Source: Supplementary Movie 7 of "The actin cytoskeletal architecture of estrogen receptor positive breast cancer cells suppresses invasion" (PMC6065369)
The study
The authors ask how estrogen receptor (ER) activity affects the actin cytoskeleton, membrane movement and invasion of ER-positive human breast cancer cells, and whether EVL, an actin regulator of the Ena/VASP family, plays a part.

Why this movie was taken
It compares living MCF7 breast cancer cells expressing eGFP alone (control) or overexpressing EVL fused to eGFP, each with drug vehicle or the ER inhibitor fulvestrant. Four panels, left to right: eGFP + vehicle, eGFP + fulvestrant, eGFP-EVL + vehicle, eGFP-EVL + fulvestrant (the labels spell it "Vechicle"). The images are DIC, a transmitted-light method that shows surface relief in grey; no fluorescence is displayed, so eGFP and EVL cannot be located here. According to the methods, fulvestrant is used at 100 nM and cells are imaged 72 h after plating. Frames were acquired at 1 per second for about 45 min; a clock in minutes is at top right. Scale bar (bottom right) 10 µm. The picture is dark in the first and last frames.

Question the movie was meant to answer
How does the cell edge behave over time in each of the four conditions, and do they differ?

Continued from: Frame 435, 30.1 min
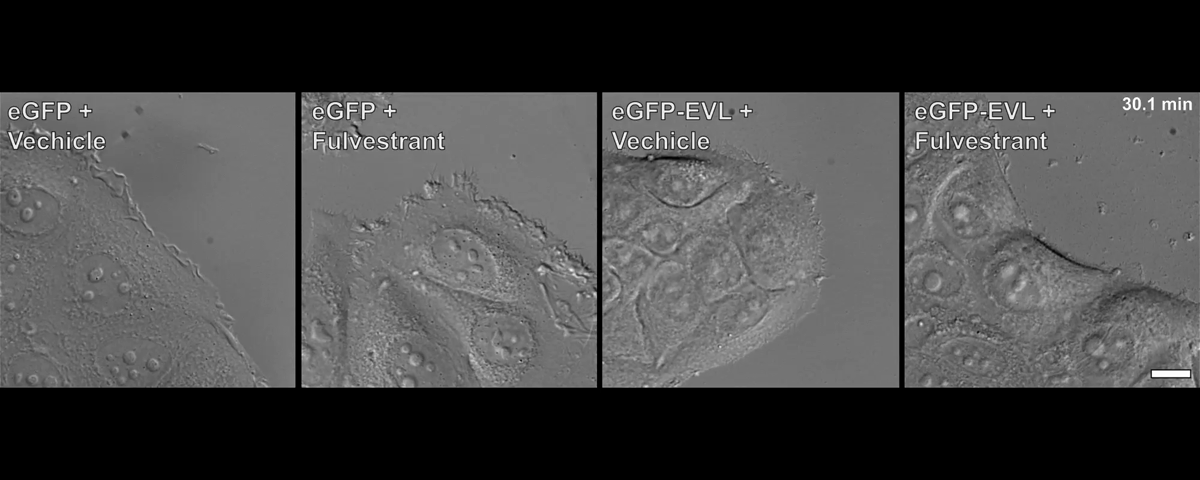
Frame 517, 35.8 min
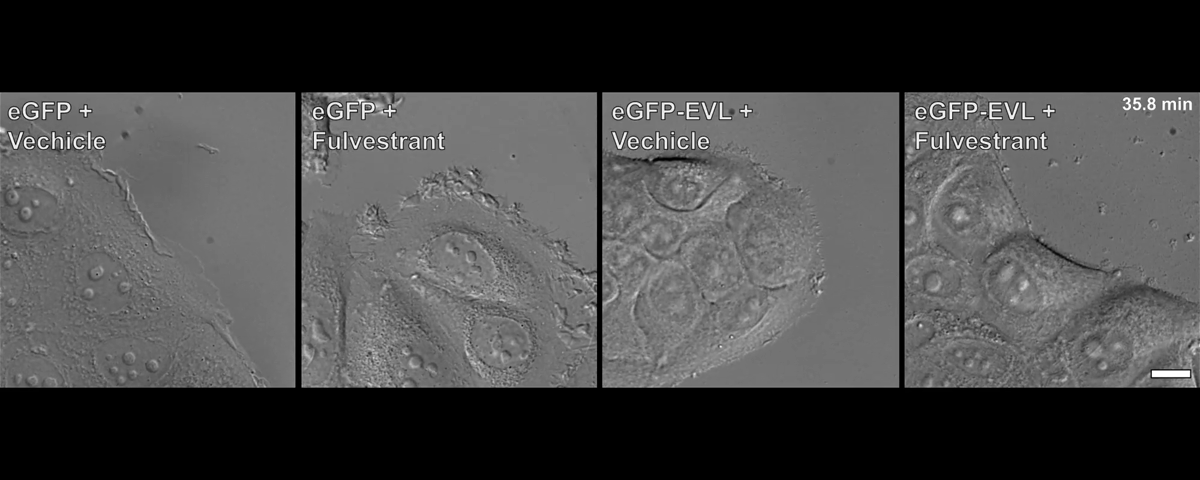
The eGFP cells on fulvestrant gather scattered protrusions into dense clumps while a thin sheet spreads beside them. Where the ruffling cell meets its neighbour near the notch, loose folds contract into a spiky knot roughly 6 µm across by 34 to 35 min, which then starts to loosen. Inward flow and contraction could bunch ruffles and filopodia like this; the knot sits at a cell-cell contact, so neighbouring membranes may contribute. Just below it, fine parallel ridges give way to a low, round-edged sheet that appears to reach over the neighbour, so protrusion is not confined to free rim. The upper rim rebuilds its crumpled folds from about 33 min, after the earlier cluster had come down.

Control cells lose many loops and narrow folds, leaving a faint, thin sheet along the middle margin. It may extend a micron or two, so some membrane now stays spread.

EVL cells on vehicle grow a small crumpled ruffle at one rim spot from about 34 min; on fulvestrant the smooth arc persists.

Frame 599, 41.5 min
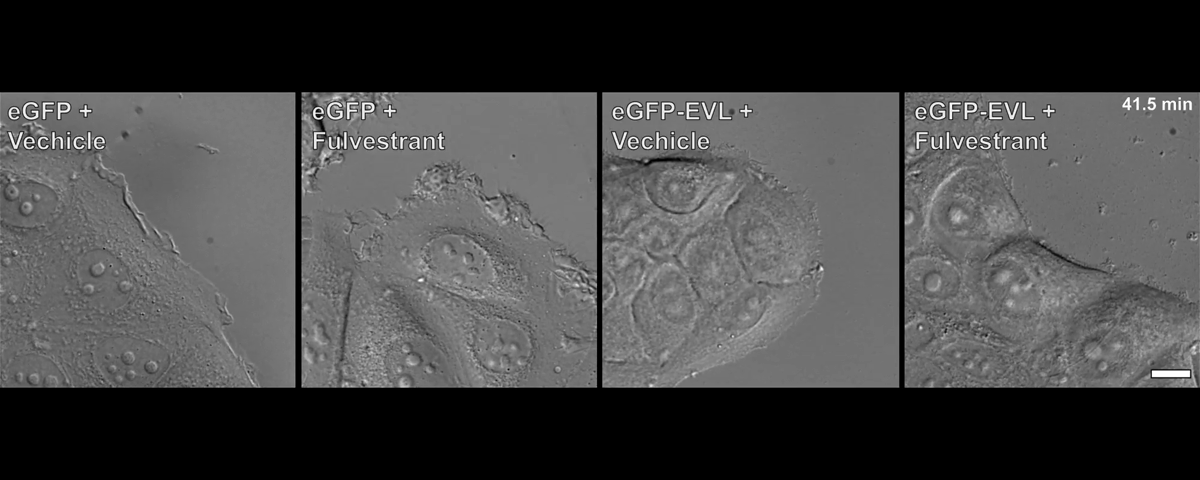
The control cells fold back the thin sheet they had just spread, so my suggestion that this membrane would stay out was premature. A ridge rises along the outer part of the sheet by 36.8 min, lengthens along the margin until 38.6 min, then breaks into loops and wavy folds, with no net advance there. The sheet was probably too weakly attached to hold against actin flow and contraction. Farther down, the margin has slowly drawn back by about 3 µm since 19 min and now ends in a straight, steep edge, so the island reshapes its rim slowly beneath the fast ruffling.

The eGFP cells on fulvestrant run the same cycle at a cell-cell contact. As the spiky knot loosens and shrinks, the low sheet beneath it holds a smooth, rounded edge over the neighbour until about 38.6 min. From about 39.7 min the edge crumples into branching folds, perhaps because gripping another cell's surface gives poor anchorage. The upper rim packs its folds into a dense mass by 37.8 min, then loosens them, and a nearby cell loses one thin sheet before raising ruffles elsewhere.

EVL cells on vehicle keep their ruffle where a cell-cell border meets the rim and raise a second small one nearby at about 39 min; by 41.5 min only a compact point remains. On fulvestrant the arc holds.

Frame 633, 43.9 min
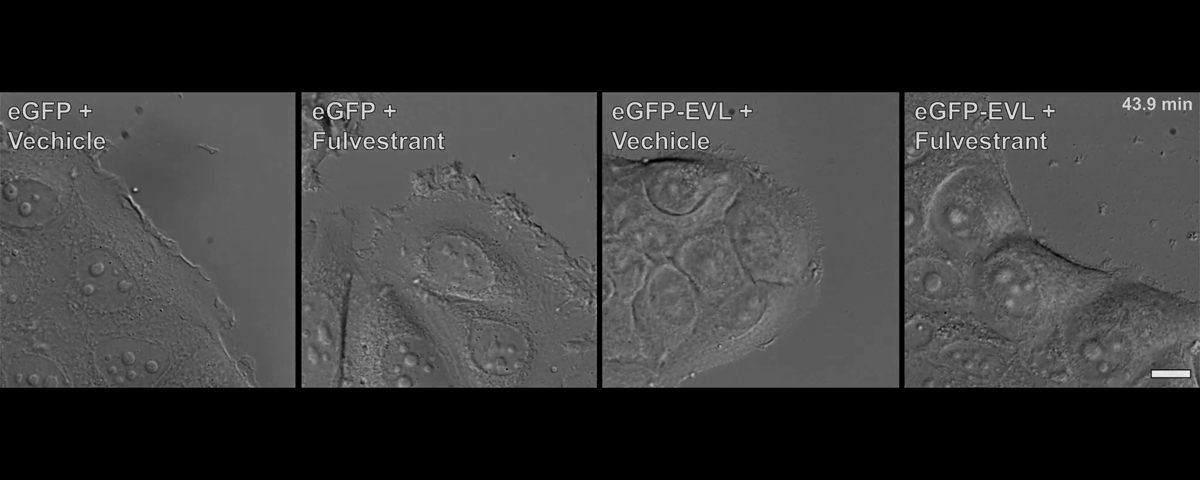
The eGFP cells on fulvestrant keep cycling protrusions to the end. Where two cells meet near the notch, the branching folds sink to a low row; at the neighbour's corner beside them a compact curled fold rises by 42.8 min, opens into small spiky folds by 43.5 min, then subsides. A nearby cell extends fine, probably filopodial spikes that shorten again, while the upper rim stays crumpled. Repeated assembly and collapse around one contact suggests ongoing actin turnover with poor anchorage.

Control cells lower their folds and spread a faint, thin sheet at mid-margin. By 43.9 min its edge has risen into a ridge, probably the start of another fold-back.

EVL cells on vehicle keep their outline with a small rim point, and a short forked fold rises on the lower lamella edge. On fulvestrant the smooth arc has lasted throughout, drawing in by only 1 to 2 µm. In other cells, excess Ena/VASP makes lamellipodia prone to lift and ruffle (PMC7239657), so these quiet rims, even with ER inhibited, favour added EVL reinforcing restraining actin over fuelling protrusion. That remains an inference from one field per condition, without visible filaments.

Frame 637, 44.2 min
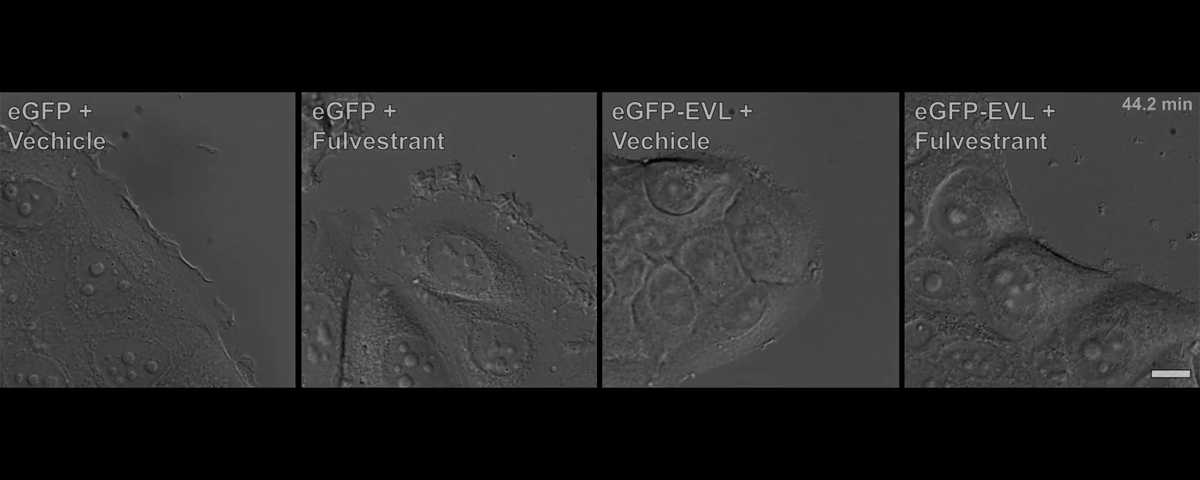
The control cells keep raising the edge of their newly spread sheet into a fold. Over about 18 seconds, the lower part of the mid-margin ridge becomes thicker and wavier while the cell body behind it holds position. This supports the fold-back I suggested in the last note: actin has probably pushed out a sheet too weakly attached to stay down, and it is now lifting and buckling. Whether it collapses fully is not seen.

The eGFP cells on fulvestrant only adjust the outlines of their crumpled rim folds, without advance. The EVL cells on vehicle keep their cell-cell borders and lamella in place, but a small forked fold on the lower lamella edge and the small point on the outer rim both persist, so this edge is quiet rather than free of ruffles. In the EVL cells on fulvestrant, the smooth arc is unchanged. The overall darkening is the movie fading out, not a cell response.

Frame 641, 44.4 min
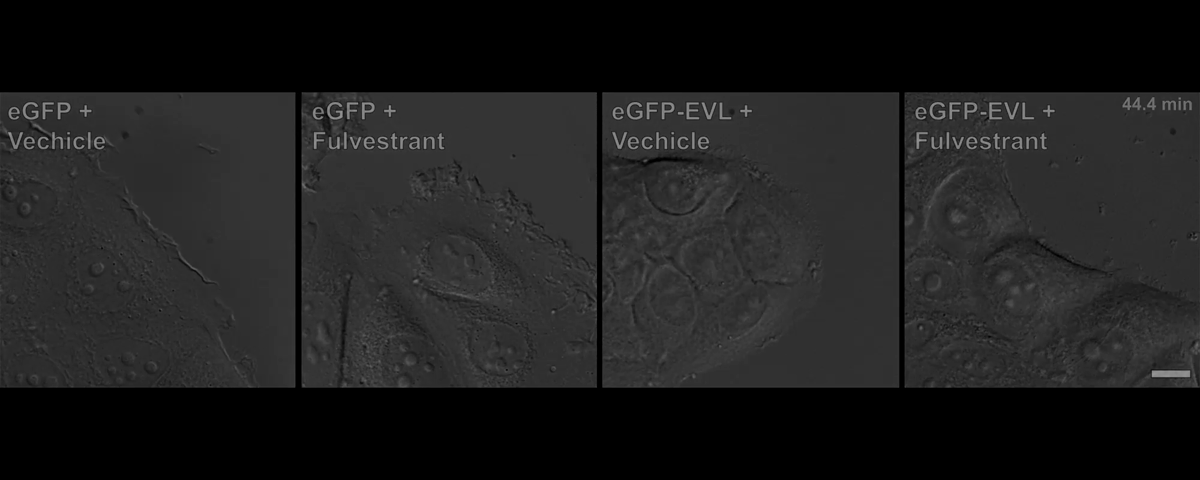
The control cells hold their newly raised ridge rather than completing its collapse. Over about 12 seconds the mid-margin fold stays continuous and wavy, with only slight changes in outline, and the cell body behind it does not move. The fold-back therefore seems to be a process of tens of seconds or longer, probably because actin keeps supporting the lifted membrane while it buckles.

The EVL cells on vehicle slightly rework the forked fold on their lower lamella edge, which becomes more kinked and broken in outline, although the fading picture makes fine membrane harder to follow. The two granules behind it and the cell-cell borders hold position, so any actin turnover there is local and does not visibly move the lamella.

The eGFP cells on fulvestrant retain their crumpled rim, with small shape changes and no advance, and the smooth arc of the EVL cells on fulvestrant is unchanged. This interval adds no new evidence about what restrains the EVL edges.

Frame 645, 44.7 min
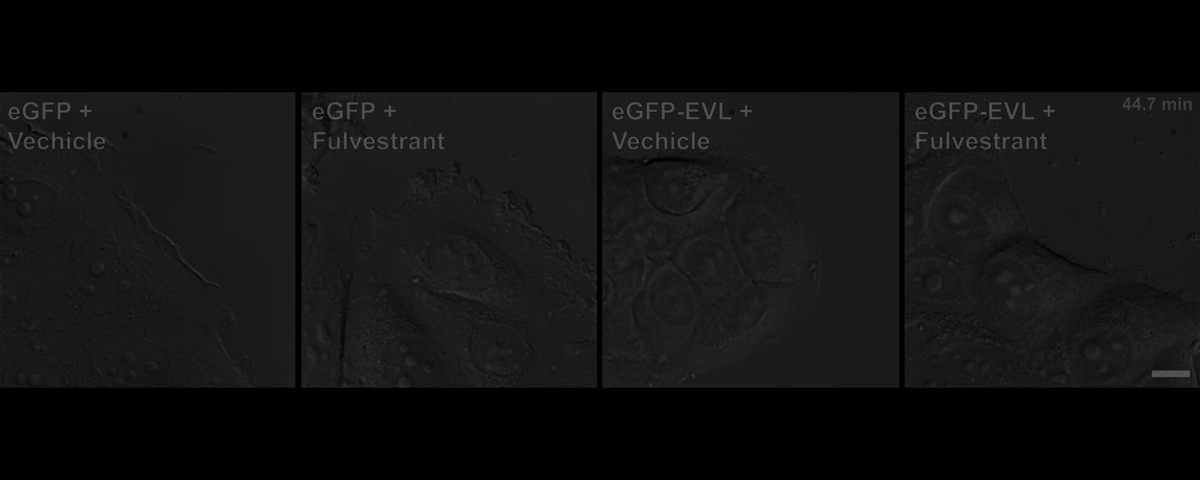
The eGFP cells on fulvestrant are still remodelling their edge as the movie ends. Over about 18 seconds, one patch of low, crumpled folds on the outer rim gathers into a more rounded arch with a steep outer flank, while the cell body behind it stays in place. This probably reflects actin-supported membrane lifting or bunching within the ruffle, as elsewhere along this rim, with no gain of ground. The control cells keep their mid-margin ridge as a continuous, wavy fold, so its collapse remains unseen.

The EVL cells on vehicle show no clear change in their rim or cell-cell borders, and the EVL cells on fulvestrant keep their smooth arc. The fade-out now hides the finest membrane, so small changes on the EVL lamella cannot be judged. The contrast between restless eGFP edges and quieter EVL edges thus lasts to the end, though its cause is still inferred.

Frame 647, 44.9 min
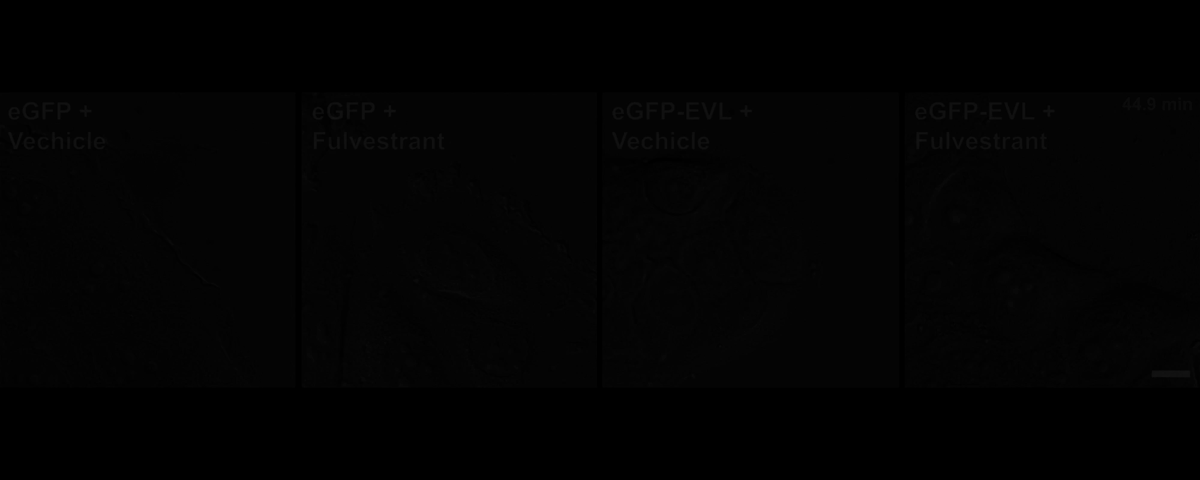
None of the four islands visibly changes over these last 12 seconds or so, and the fade-out leaves too little contrast to judge fine membrane. The control cells still hold their mid-margin ridge as a continuous fold, so the movie ends before that sheet either collapses or settles. The eGFP cells on fulvestrant keep their crumpled outer rim, while the EVL cells keep a rounded lamella on vehicle and a smooth inward arc on fulvestrant.

The end state therefore matches the longer record: ruffles cycle with little net advance in both eGFP islands, more extensively on fulvestrant, whereas EVL-overexpressing edges stay quieter even with ER inhibited. Added EVL probably helps build actin that restrains the edge, but DIC shows neither filaments nor tension, and one field per condition cannot separate this from differences in cell packing or island shape.

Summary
Cells at the rim of an MCF7 island can push membrane outward, probably by actin assembly, but whether it stays depends on adhesion and on tension in the edge. In the eGFP cells, most protrusions lifted, folded back and travelled inward. Control cells made narrow ridges that moved in at about 1 µm/min, paused at 14–16 min, then resumed, with thin sheets that folded back (25–30 and 36–41.5 min). Their lower margin slowly withdrew by 3–4 µm.

The eGFP cells on fulvestrant ruffled more extensively from the first frames, with folds running inward at about 2 µm/min on the outer rim and up to about 4 µm/min in the tall clusters. They added spikes (10–16 min), a low sheet that held from about 20 min, and a clump of folds at a cell-cell contact (34–35 min), with little net advance.

EVL cells on vehicle kept a broad lamella with small ruffles, mostly where a cell-cell border reached the rim and along the lower edge; their upper rim drew back about 2 µm. EVL cells on fulvestrant kept a smooth inward arc, which drew in 1–2 µm, and a thin sheet making tiny folds. Restraining actin could explain these quiet edges, but DIC shows neither filaments nor tension.

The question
The edges do differ. Per length of rim, the eGFP cells on fulvestrant changed two to five times as much membrane as the busy control mid-margin, and both EVL rims changed at least about five times less than that margin. Fulvestrant thus did not produce extensive ruffling in this EVL field. Frames at 1.4, 18.8 and 43.9 min show the contrast; the dark first and last frames add little.

The movie answers the question partly. One field per condition cannot show that treatment or EVL caused the differences, because cell packing and island shape also vary. It does not show EVL's location or mechanism, or test invasion. Companion movies of the study help: EVL-depleted cells given estrogen carry tall ruffles where control cells given estrogen keep a low margin (Supplementary Movie 6), and in an EVL-overexpressing island EVL lines a smooth rim backed by a myosin-rich band (Supplementary Movie 8).

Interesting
First, control ruffling comes in bouts (near 3, 6–7, 11, 20–23, 32 and 37–42 min) separated by low margins. This could reflect slow feedback between actin assembly, adhesion and membrane tension. Confidence is moderate for the bouts and low for any regular period. Longer kymographs across many cells, with an actin reporter, would test it.

Second, an eGFP cell on fulvestrant appears to extend a low sheet over its neighbour, which later crumples (35–41 min). Loss of ER activity might alter contact inhibition of protrusion, or this may be ordinary junction remodelling. Confidence is low to moderate, since overlap is hard to judge in DIC. Differently labelled neighbours and E-cadherin imaging in both eGFP conditions would help.

Third, EVL cells on vehicle ruffle repeatedly where a cell-cell border meets the rim (about 4–13, 28 and 33–44 min), while the stretches between stay quiet. A restraining cable might be interrupted at junctions, or junctions might recruit actin assembly. Confidence is moderate for the pattern and low for the cause. Imaging EVL, actin and myosin there, with laser cuts beside and away from the junction, would test it.

